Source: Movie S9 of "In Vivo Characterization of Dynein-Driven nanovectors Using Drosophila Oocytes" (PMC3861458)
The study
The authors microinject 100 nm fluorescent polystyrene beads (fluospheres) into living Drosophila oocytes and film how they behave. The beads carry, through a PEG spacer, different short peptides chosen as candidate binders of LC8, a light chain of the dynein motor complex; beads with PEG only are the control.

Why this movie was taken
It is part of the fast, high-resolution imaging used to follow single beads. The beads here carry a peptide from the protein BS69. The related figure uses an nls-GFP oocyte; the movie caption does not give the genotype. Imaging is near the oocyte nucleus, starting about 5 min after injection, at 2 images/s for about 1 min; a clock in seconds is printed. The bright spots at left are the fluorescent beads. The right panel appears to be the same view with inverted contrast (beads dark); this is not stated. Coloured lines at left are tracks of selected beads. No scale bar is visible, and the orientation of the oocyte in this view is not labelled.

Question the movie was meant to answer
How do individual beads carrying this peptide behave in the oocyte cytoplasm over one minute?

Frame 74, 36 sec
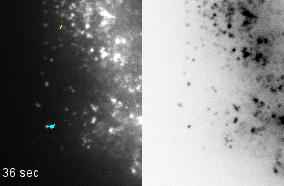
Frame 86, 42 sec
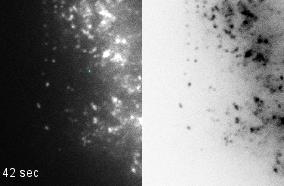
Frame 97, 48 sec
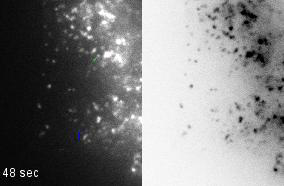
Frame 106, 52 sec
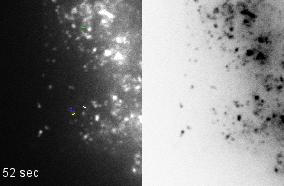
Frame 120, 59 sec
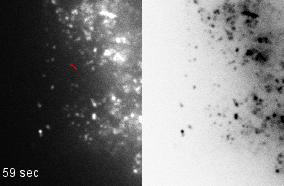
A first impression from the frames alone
One bead runs outward, stops, then travels most of the way back in full view. The frames show a bead moving along the cluster edge, turning, heading almost straight outward until about 51.5 s, then returning most of the way by about 56 s at roughly half its outward speed, while the adjacent clusters barely shift. A smooth 4 s return is slower than the half-second spring-back of another bead in this movie. Inference: the return could be opposing motors, a switch to a differently oriented microtubule, or slow viscoelastic recoil. The unequal speeds are the useful clue. If LC8 brings in dynein, kinesin recruited with it, or beads attached to native cargo, could explain two-way travel.

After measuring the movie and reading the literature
A dynein-bait bead runs out, then turns back
In a fly oocyte, one injected bead carrying a dynein-binding peptide ran outward for about 3.5 seconds, turned almost straight around and went most of the way back at a slowing pace, for a reason this movie cannot show.

What cannot be tested comes first. No microtubule or motor is labelled, no fast PEG-only movie exists, and the other bead time-lapses run at one image per 5 min. So the cause of this event stays open.

Dynein carries cargo to microtubule minus ends, and the paper asks whether an LC8-binding peptide can link beads to it. Movie S9 is presented as beads moving anteriorly. The bead examined here does so, then comes back.

On the overlay-free panel it leaves the upper cluster's edge at frame 97, moves 13 px in 3.5 s, turns at frames 104-105, and covers 62% of the way back by frame 113 and 77% by the last frame. The kymograph is one unbroken V, a linker joins it as one track, and the neighbouring cluster moves about 1 px. The first reader's observation therefore stands, with a refinement: the return fades from about 2.5 to 0.6 px/s.

Steady motor speed throughout is rejected. A delayed exponential, as expected for recoil after a stalled motor lets go, has the lowest AICc in every fit, but in most only slightly below a pause followed by two speeds. For general recoil the evidence is poor: pooled over 27 runs, motion after a run did not differ from a time-reversed control, although that test is weak. The longest other runs came back little within 5 s, yet 8 of 26 runs came back more than a quarter of the way, and 3 of 26 more than half. I hold recoil and an active or microtubule-borne return level. The return lies about 1 px beside the outward path, no more than local drift, so whether it used the same track is unknown.

The authors' green line covers the outward leg and is gone by frame 106; the return is neither tracked nor mentioned in the passages read. Fig. 5a' shows an earlier ten seconds. They do report that 68% of directed BS69 beads go anteriorly, so other directions are implied.

Two-way motion of dynein-peptide particles is known: peptide-coated gold alternates direction in cultured cells. In oocytes, native particles reverse rarely: none clearly in over 3000 oskar tracks, 1.9% for bicoid. But one in 9 long runs is not significantly above 1.9% (probability 0.16). What remains is one well-resolved reversal of an LC8-peptide bead in an oocyte: real, modest, and of unknown cause.

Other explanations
1. Elastic or tether recoil after the motor lets go, about 45%. For: delayed exponential (delay 0.4-0.6 s, time constant 2.3-3.7 s) has the lowest AICc in all six fits, and the bead heads back near its origin; a stall before release would explain the delay. Against: its lead over a pause plus two speeds is 14 in raw f104-113 but only 0.4-6 elsewhere, and the two-speed residual is sometimes smaller (0.06 against 0.09 px); an immediate exponential is worse. General recoil is not shown: post-run displacement in 27 runs (this return included) has median -0.29 px, time-reversed control 0.49 px, p = 0.74. That pooled test is weak, mixing short, possibly diffusive runs. Partial returns do occur: 8 of 26 runs of 5 px or more came back over 25%, e.g. 3.3 of 7.1 px, and the 17.4 px runner came back 4.8 px when followed longer.
2. Same track or another: the return lies 0.9-1.7 px beside the outward path in f107-113, 0.6-1.3 px after drift correction. Cannot tell.
3. Drift or flow, under 3%.
4. Another bead coming into focus, about 2%.
5. Diffusion, about 5%: legs are directed, though one whole-track alpha is 1.17.

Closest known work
Nearest: PMC5877387 (opened): gold particles with dynein-binding peptides move linearly with pauses and alternating directions, microtubule-dependent, in cultured cells. Same: artificial particle, dynein-binding peptide, two-way motion. Left as new: one resolved reversal of an injected LC8-peptide bead in the oocyte.
PMC2585615 (opened): kinesin-driven oskar particles, no clear 180 degree reversal in more than 3000 tracks in oocytes.
PMC5125753 (opened): dynein-driven bicoid particles in oocytes, 1.9% reversals.
PMC10662051 (opened): purified dynein and kinesin-3 on vesicles reverse; in vitro.
PMC10202831 (opened): oskar runs in oocyte extracts go about 2:1 plus to minus.
Not opened, abstracts only: PMC5983873 (adenovirus two-way motion), PMC4674899 (endosomes on an elastic tether).

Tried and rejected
Drift: rejected (a first attempt failed on a function argument). Mistaken identity: rejected. Contamination by the late second spot: refitted with two spots, conclusions unchanged. Steady-speed return: rejected. General recoil after runs: not shown, weak test. Same-track test: inconclusive. 'Reverses more often than bicoid particles': not supported; at 1.9%, one or more in 9 has probability 0.16, and 3 or more in 26 has 0.013, but those 3 include short moves by a looser rule, so the comparison is not like for like. My earlier lean to an active return: withdrawn after a check. My earlier remark that track cutting may raise the anterior count: dropped, one bead cannot test it.

